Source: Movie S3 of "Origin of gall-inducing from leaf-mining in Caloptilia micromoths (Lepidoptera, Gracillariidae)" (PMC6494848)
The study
The authors compare the development of two closely related micromoths (Lepidoptera, Gracillariidae) that feed on Glochidion plants: Caloptilia cecidophora, whose larvae induce galls, and C. ryukyuensis, which does not. They use leaf sections, body measurements and films of the living insects.

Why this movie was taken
It is the film of the non-gall-inducing species, C. ryukyuensis, for comparison with a matching film of C. cecidophora (Movie S2). The opening title card reads "Caloptilia ryukyuensis, Life history", and a caption in a later frame reads "Adult". The supplement gives the host plant as Glochidion lanceolatum; the methods describe rearing on G. zeylanicum. Each stage of larval development was filmed with a Pentax K3 camera and a Leica S6E binocular microscope. No stain, fluorescent marker or genetic modification is mentioned for the filming; colours are presumably natural. It appears to be an edited film rather than one continuous time-lapse. Frame interval, playback speed and scale are not stated.

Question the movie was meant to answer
What do the different life stages of this species look like, and where and how do the larvae live and feed on the host plant?

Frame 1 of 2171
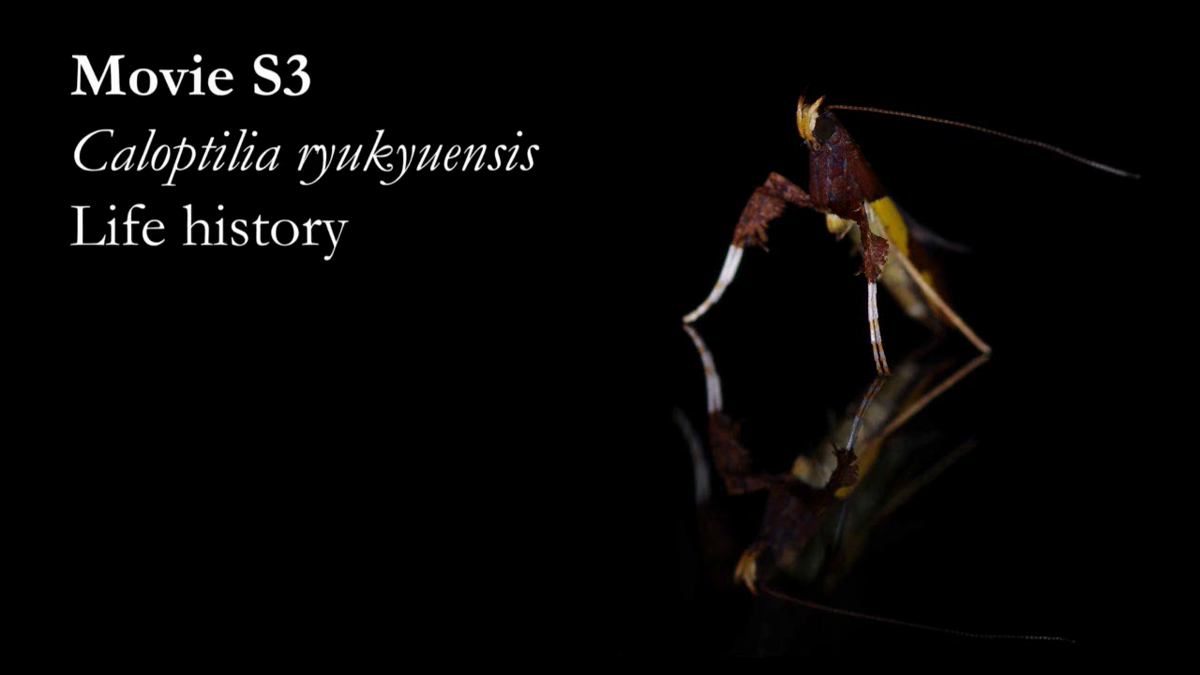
The system is a small moth and the leaf that feeds its young. Caloptilia ryukyuensis belongs to the Gracillariidae, a family of mostly leaf-mining moths whose larvae typically change both body form and diet as they grow. In related species, a flattened young larva slices open leaf cells and drinks their contents inside a thin mine. After a later moult it becomes a more cylindrical caterpillar with chewing mouthparts and a working silk spinneret, and many Caloptilia then leave the mine to feed inside a rolled leaf. The film asks where this species lives and feeds on Glochidion at each stage. Because its relative C. cecidophora induces galls, the comparison can show which larval habits accompany galling and which the two species share.

The life cycle is introduced here at its end point, the winged adult, which has completed metamorphosis. The moth props its forebody high on splayed legs, the typical gracillariid resting posture, with its narrow wings folded back along the body. Dense scales thicken the upper segments of the front legs, while the tarsi are slender and pale, and a long, thread-like antenna, a major organ of smell, extends backward. No larva or host leaf appears yet, so feeding cannot be judged, and a single frame cannot show behaviour.

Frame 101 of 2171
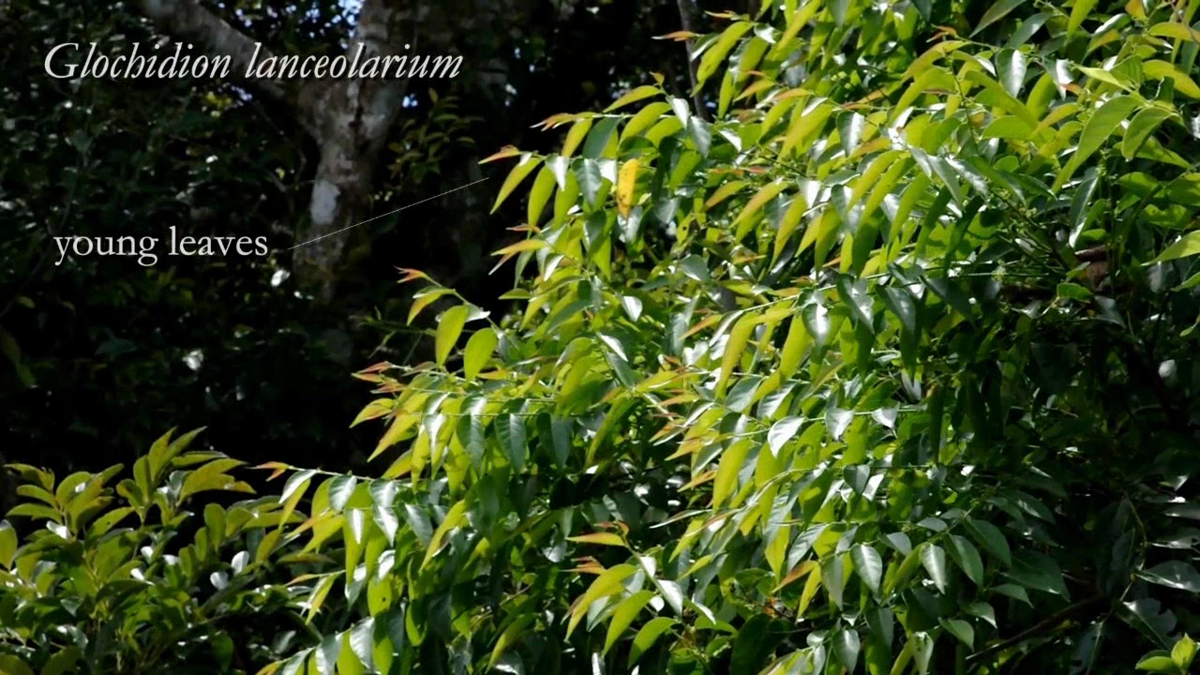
The system is now the host plant, whose shoots are producing the tissue that a new generation of larvae could use. The tree, captioned *Glochidion lanceolarium* (the supplement's "lanceolatum" is probably the same host), carries a gradient of leaf age along each shoot. The smallest leaves at the tips are flushed with pigment, probably anthocyanins made before the chloroplasts are complete, while those further back are broader, glossier and rich in chlorophyll.

The caption singles out the young leaves, which suggests that egg-laying or early feeding happens there. In many plants, expanding leaves have thin cuticles, soft walls and plenty of nitrogen, so a tiny larva can cut into them more easily. Their cells may also still be dividing, which matters for the comparison: a gall inducer needs tissue that can be made to grow, whereas a plain miner needs only cells to eat. No eggs, mines or rolled leaves can be made out at this distance, so the feeding site remains unshown.

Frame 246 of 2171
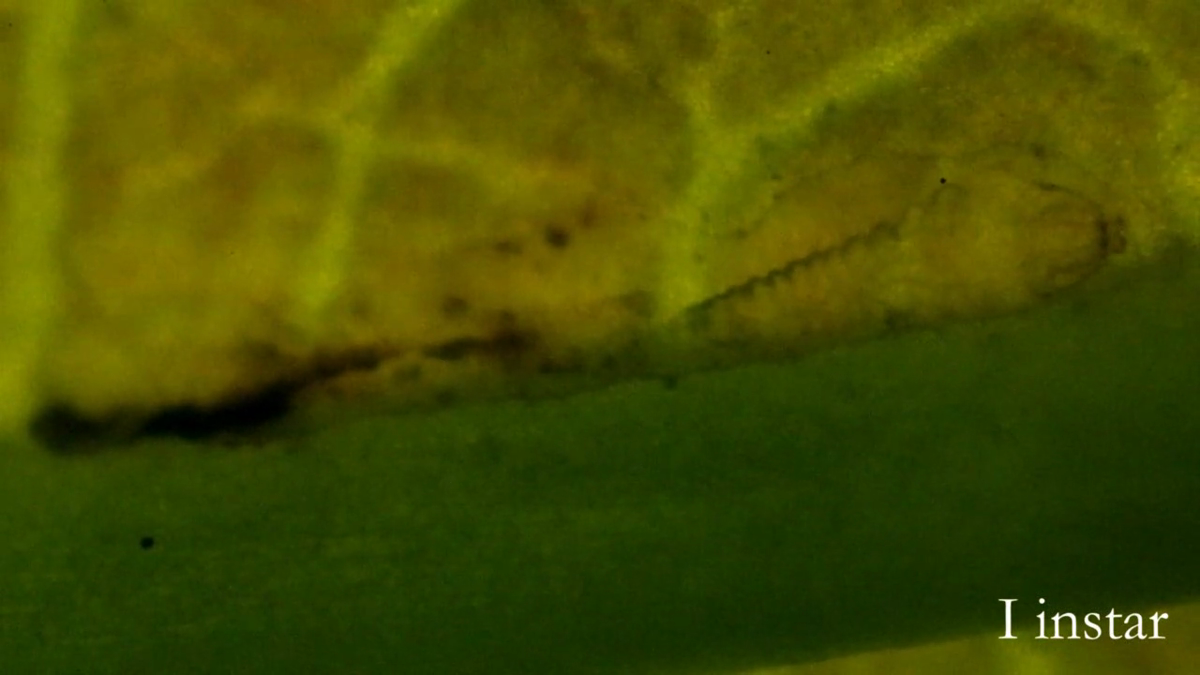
The newly hatched generation is already inside the leaf: the first-instar larva has tunnelled away from its egg along a thick vein, probably the midrib. The captioned egg sits in the dark patch against that vein, and a narrow, discontinuous dark trail leads from it toward the larva, whose head lies at the far end. The trail is probably frass plus browned, wounded plant cells. In related gracillariids the hatchling bores through the egg's underside straight into the leaf, avoiding exposure.

The larva is pale and translucent, broad in front and tapering behind; the saw-toothed line is probably the segmented edge of its abdomen. Once the head comes into focus, a small, dark, forked block projects straight forward from its tip. These are probably the mouthparts, and their forward aim fits a flattened sap-feeder that cuts in the plane of the leaf. They hold their shape here, so no feeding stroke is evident. The surrounding leaf shows no obvious swelling, although thickness cannot be judged from this view. The larva makes no clear advance, so the trail records earlier travel.

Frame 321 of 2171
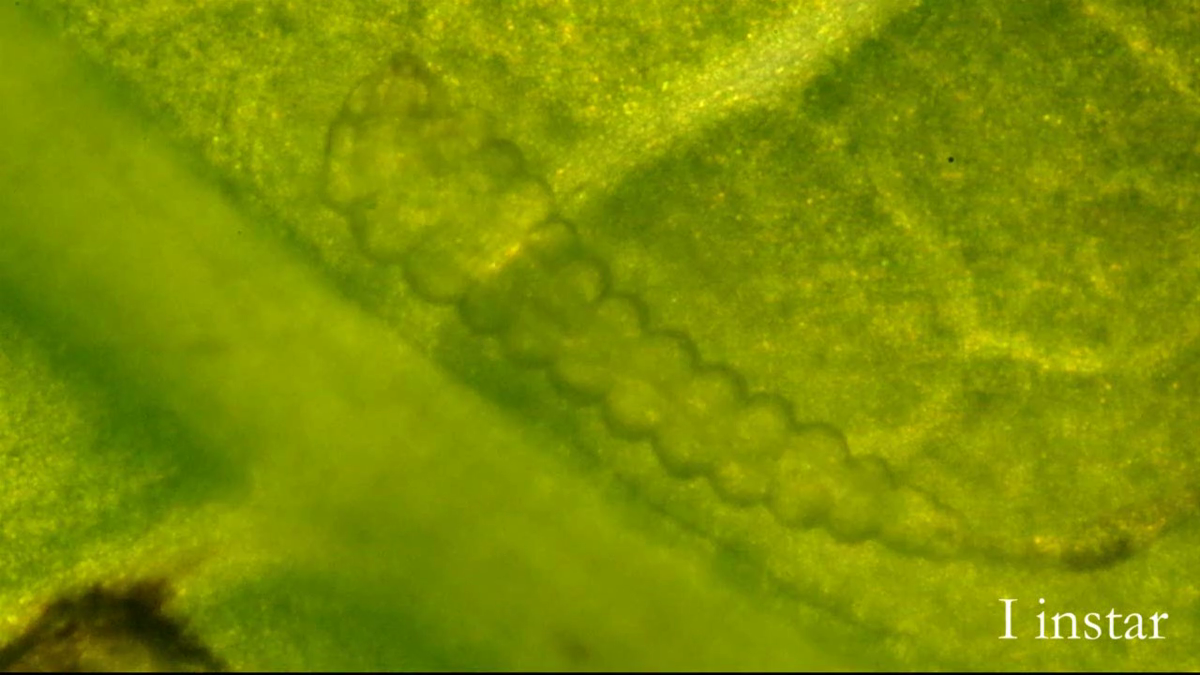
The first-instar larva is a flat miner lodged in a very thin layer of the leaf, and its mouthparts are at work although its body goes nowhere. In a closer view of the first larva, the dark forked tip of its head slowly spreads and narrows while the head rocks slightly, and streaks fan back from it through the head, probably the muscles and tendons that move the mandibles. The thorax and abdomen make no clear advance, so mining is slow. No severed cell is resolved.

The film then cuts to a first instar on another stretch of leaf, possibly a different individual. This view supports reading the saw-toothed line as the abdomen's edge: both sides are scalloped, one bulge per segment, behind a broad head and thorax. With no legs evident, such bulges probably brace the body against the mine walls.

This larva also lies beside a thick vein, with dark material, probably frass, behind its tail. Its body crosses a side vein that remains traceable up to it, suggesting a shallow mine, perhaps within the epidermis, that passes over or under the vein. Its gut shows no dense mass of chewed green tissue, which fits a liquid diet without proving it. The surrounding tissue shows no obvious swelling.

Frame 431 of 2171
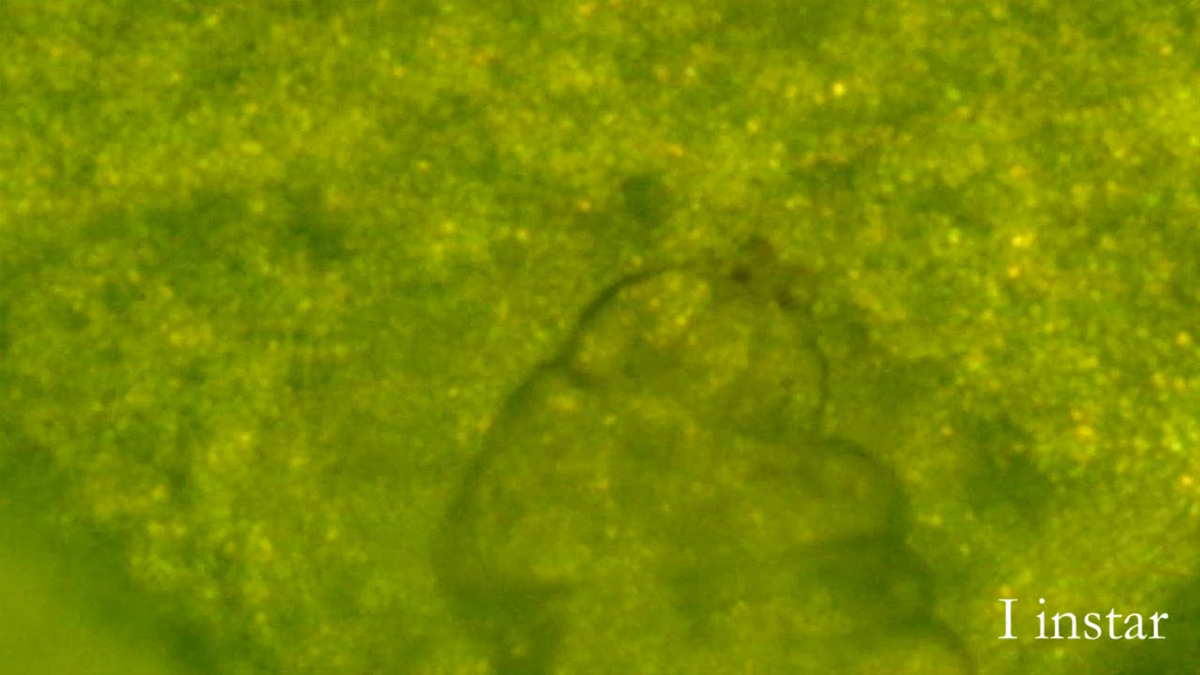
The first-instar larva works as a wedge inside the leaf, with its head leading into tissue that still looks intact. In the wider view its body and trail hold their place, so there is no clear advance, but the small head pivots a little on the thorax and the dark tip at its front keeps changing shape. The larva is therefore probably working its mouthparts against the mine front while the body stays braced. The film then cuts closer to the front end of a larva, probably the same one, where a small rounded head sits ahead of a much broader thorax.

In sap-feeding gracillariids the mouthparts point straight forward, and flat, blade-like mandibles slice cell walls in the plane of the leaf, so the larva can drink the released sap without needing headroom. The brown specks at the front edge of this head are probably hardened mouthparts, since the dark tip moved in the wider view, though some freshly wounded, browned plant cells could lie among them. No cut cell is resolved. The grainy green tissue, probably chloroplast-rich mesophyll, shows through head and thorax alike, which supports a thin, nearly transparent animal in a shallow mine, perhaps leaving that mesophyll uneaten.

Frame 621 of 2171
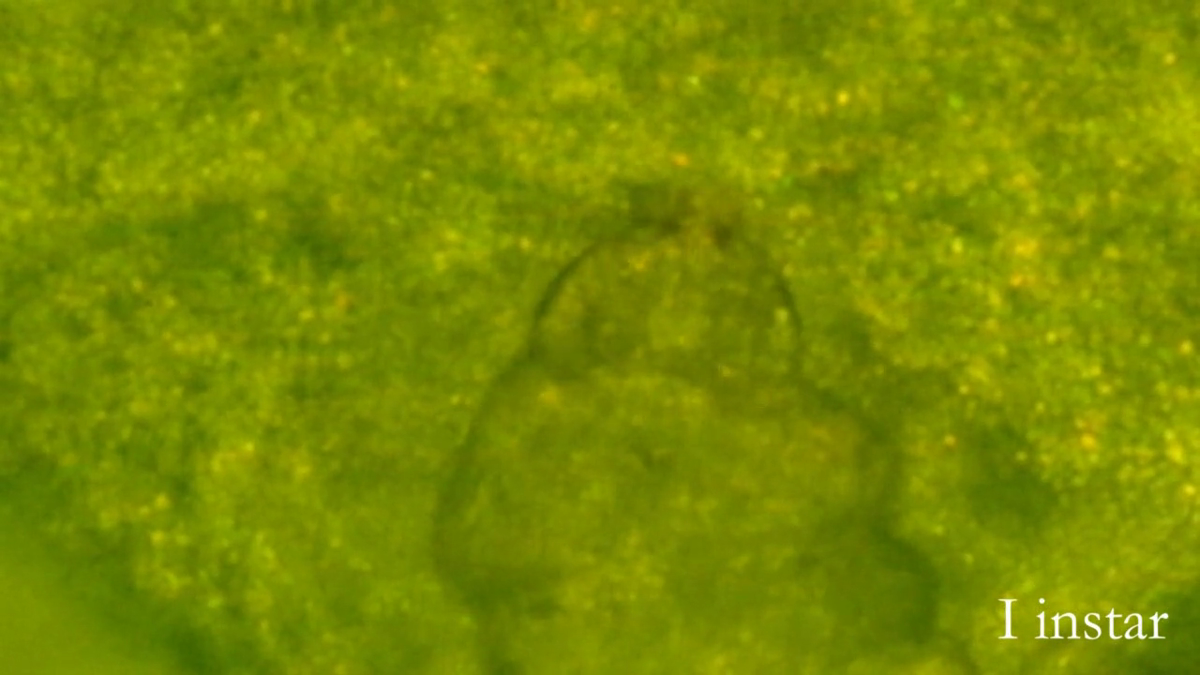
The first-instar larva is now actively working its mine front, swinging its head from side to side while the thorax stays largely anchored. The head starts turned toward one flank, swings to the other while stretching forward, then returns and settles near the midline, and the neck and thorax edges reshape with it. The dark structures at its tip travel with the head, so they are mostly mouthparts; only a faint spot in the leaf ahead stays put, probably a damaged or pigmented cell. During the sweep the mouthparts repeatedly separate into a close pair and merge into one blot, probably the two mandibles opening and closing.

This sweep probably lets flat mandibles slice a broad arc of cells without moving the whole body, as in other sap-feeding gracillariids. Muscles in the thorax and neck probably drive it, with the wide thorax wedged against the mine walls. Individual cuts and swallowing are not resolved, and net advance is slight. The chloroplast-rich tissue around and beneath the head keeps its pattern, which fits shallow feeding that spares the mesophyll.

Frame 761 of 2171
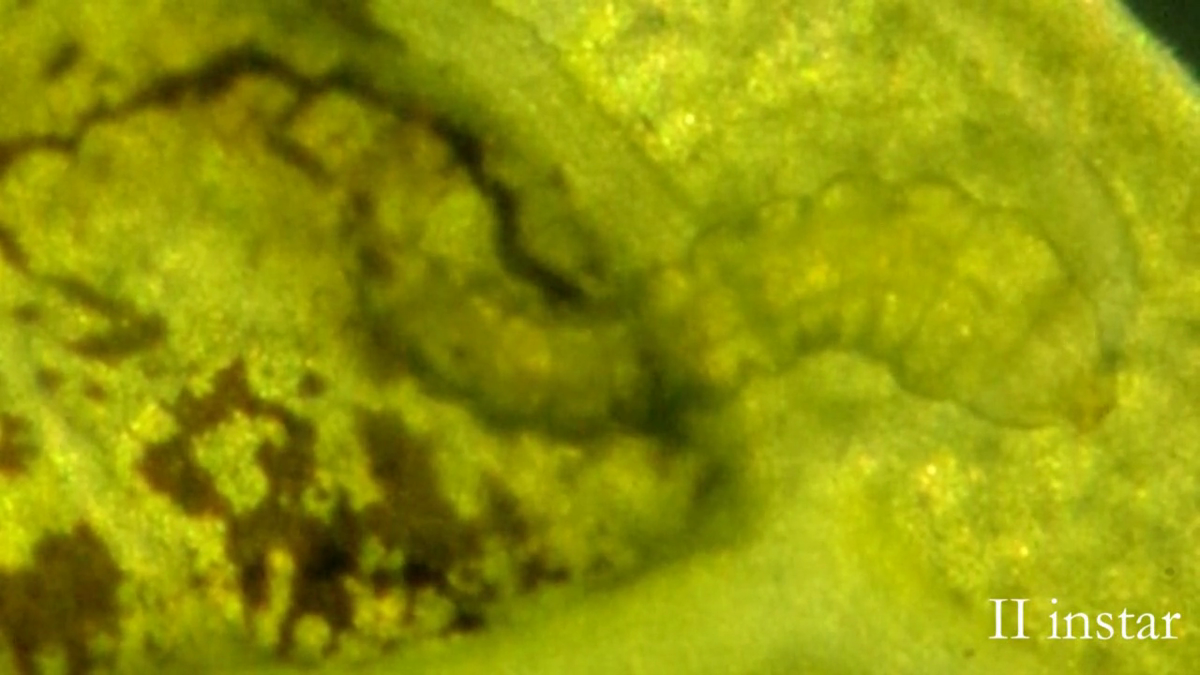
The film moves to the second instar, and after this moult the larva is still a translucent leaf miner, now with many body segments bulging along a curved abdomen. Its rear lies in the older, darkened mine while its front half reaches into fresh tissue, so the body appears to bend across a thick vein. Crossing that barrier fits a shallow, probably epidermal mine that need not cut through the vein's core.

The body makes no clear advance, but the brownish tip of the head changes shape rhythmically, about once every 12 frames, while slowly turning forward. The mandibles are probably opening and closing, so the larva is likely feeding in place rather than resting. A pale arc bordering the head and thorax is probably a strip of cells opened by a sideways sweep like that seen in the first instar. Behind, the dark winding line is probably frass, and the brown blotches probably oxidised phenolics in damaged cells, though plant pigment is possible. Green grain persists beneath the larva's front, but the browning suggests that some deeper tissue may be harmed. No obvious swelling surrounds it.

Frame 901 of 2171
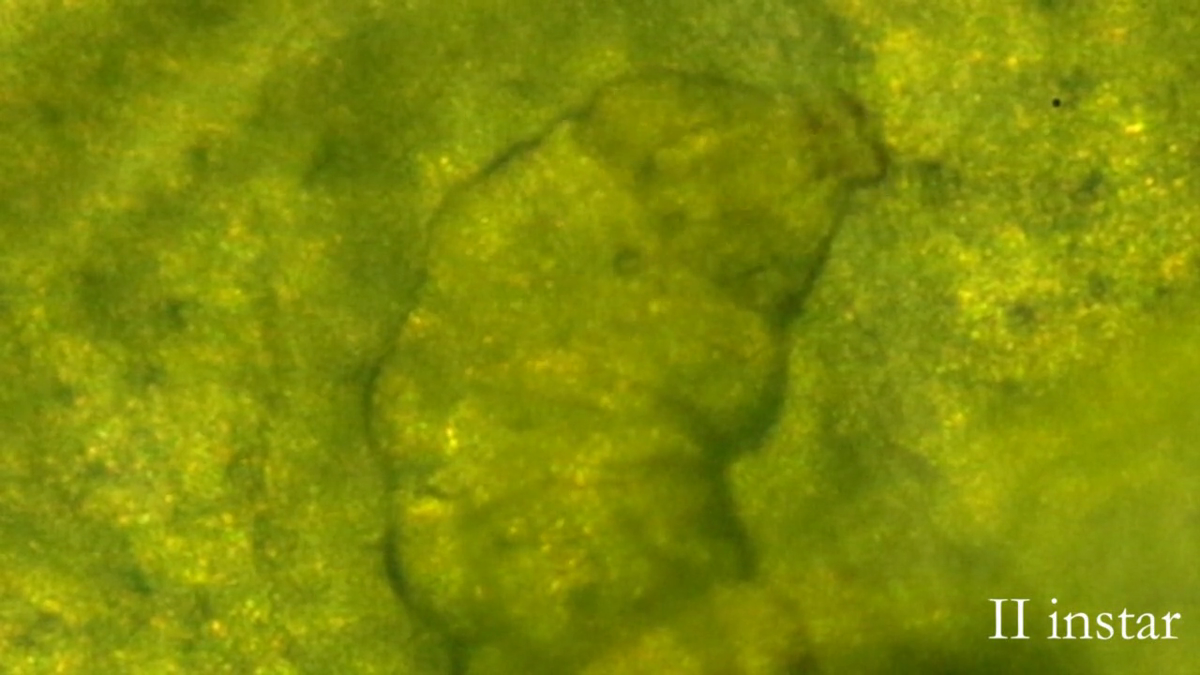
The second-instar larva is feeding actively with its body braced in the mine: its mouthparts open and close again and again while the outer flank barely shifts. In this closer view, probably of the same larva, the brown tip of the head alternates between a blunt, widely parted form and a closed point about every 12 frames, matching the rhythm of the wider view. The two moving arms are probably the mandibles, which slice cells ahead without the first instar's broad head sweep. The larva makes no clear advance.

Streaks inside the head converge on the mouthparts early on and fade later. They are probably mandible muscles or tendons, or muscles of the sucking pump, although internal ridges or a focus change could also explain them. A small dark, ring-like spot appears inside the head, then slides backward into the thorax while the flank stays still, and near the end a second spot appears where the first began. These could be swallowed droplets, particles or gas bubbles passing down the foregut, although internal tissue moving into focus is possible.

Sap-drinking therefore gains support but stays unproven, since no cut cell or fluid is resolved. The chloroplast-rich grain still shows through the broad thorax, so the tissue beneath this part of the larva looks largely spared, unlike the browned area seen behind the larva earlier.

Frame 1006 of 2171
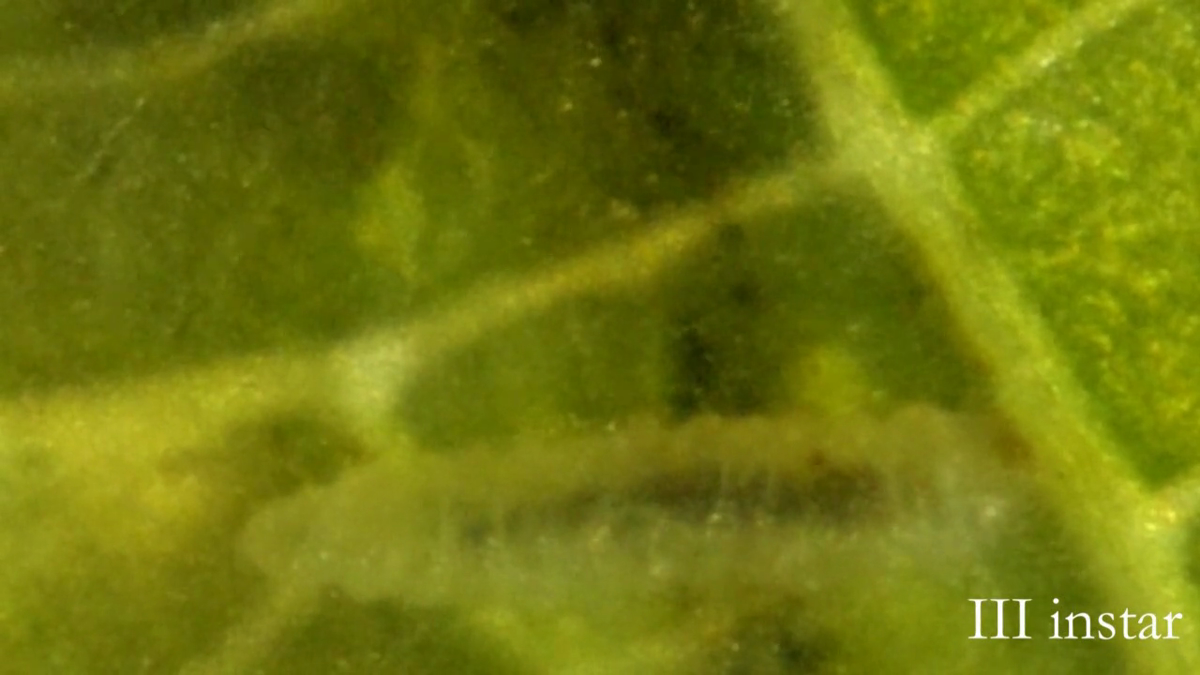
The third-instar larva has a new body plan and probably a new diet: the flat, translucent sap-feeder has given way to a rounder, evenly segmented caterpillar with a dark gut. The dense material along its midline is probably swallowed leaf tissue, suggesting that chewing mouthparts now take whole mesophyll cells, although the mouthparts are unresolved. In related gracillariids a moult makes this same switch.

The larva appears hazy, probably because it lies beneath a thin epidermal roof. Around it the leaf is unevenly dark, with green patches between veins that still stand, whereas the granular green mesophyll beyond the thick vein looks intact. This fits a deeper, blotch-like mine in which soft tissue is eaten and tough veins are left, with the thick vein perhaps acting as a border.

During the shot the larva shifts only slightly; its segment bulges and dark gut outline change subtly, perhaps through body-wall or gut contractions. No bite is visible, and no obvious gall-like swelling appears, though leaf thickness remains unknown.

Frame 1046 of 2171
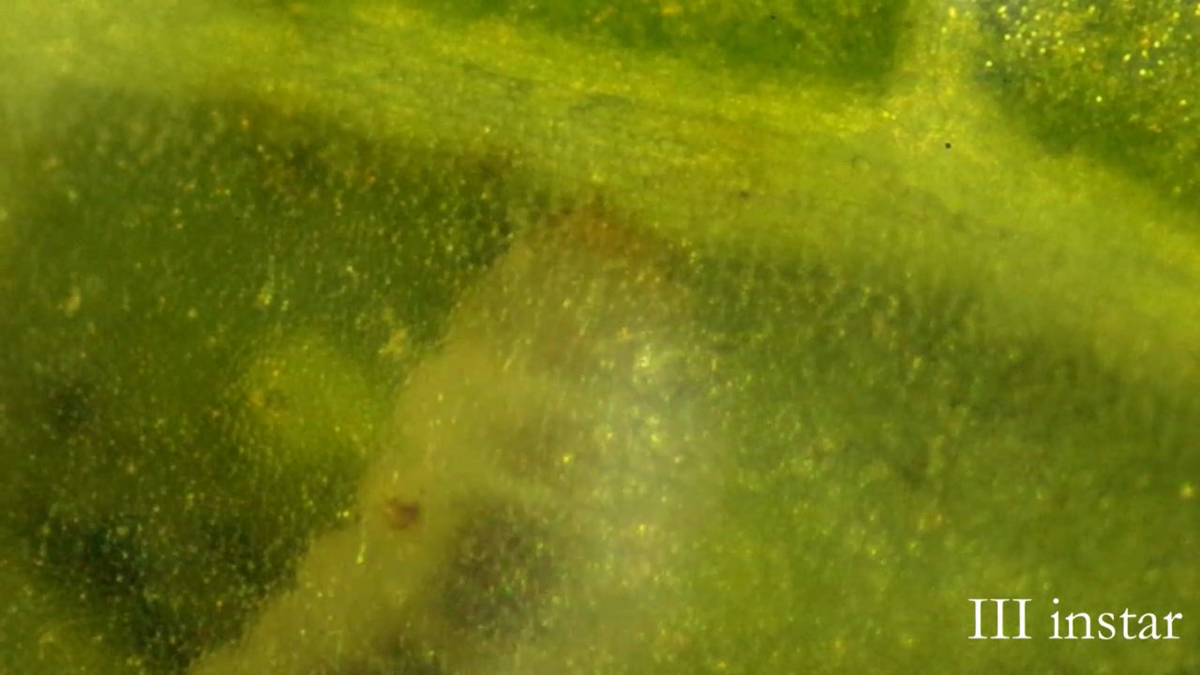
The third-instar larva works its head against the side of a thick vein, beneath a leaf roof that is still intact. In this closer view, probably of the same larva, a fine pebbled texture that looks like epidermal cells runs across both the dark mine and the body. That strengthens the reading that the caterpillar is eating out the interior and leaving the epidermis as cover.

The brown-tipped head first sits close to the vein, then draws back slightly and turns blunter and fainter. The larva is probably retracting its head or tipping it deeper, as a chewer biting down into mesophyll might, although no bite is resolved. Dark material in the front of the body also becomes less visible, perhaps because gut contents shift or the thorax changes shape and depth. A brown spot over the flank stays put, so the body as a whole makes no clear advance. The vein shows no visible damage, consistent with it acting as a barrier.

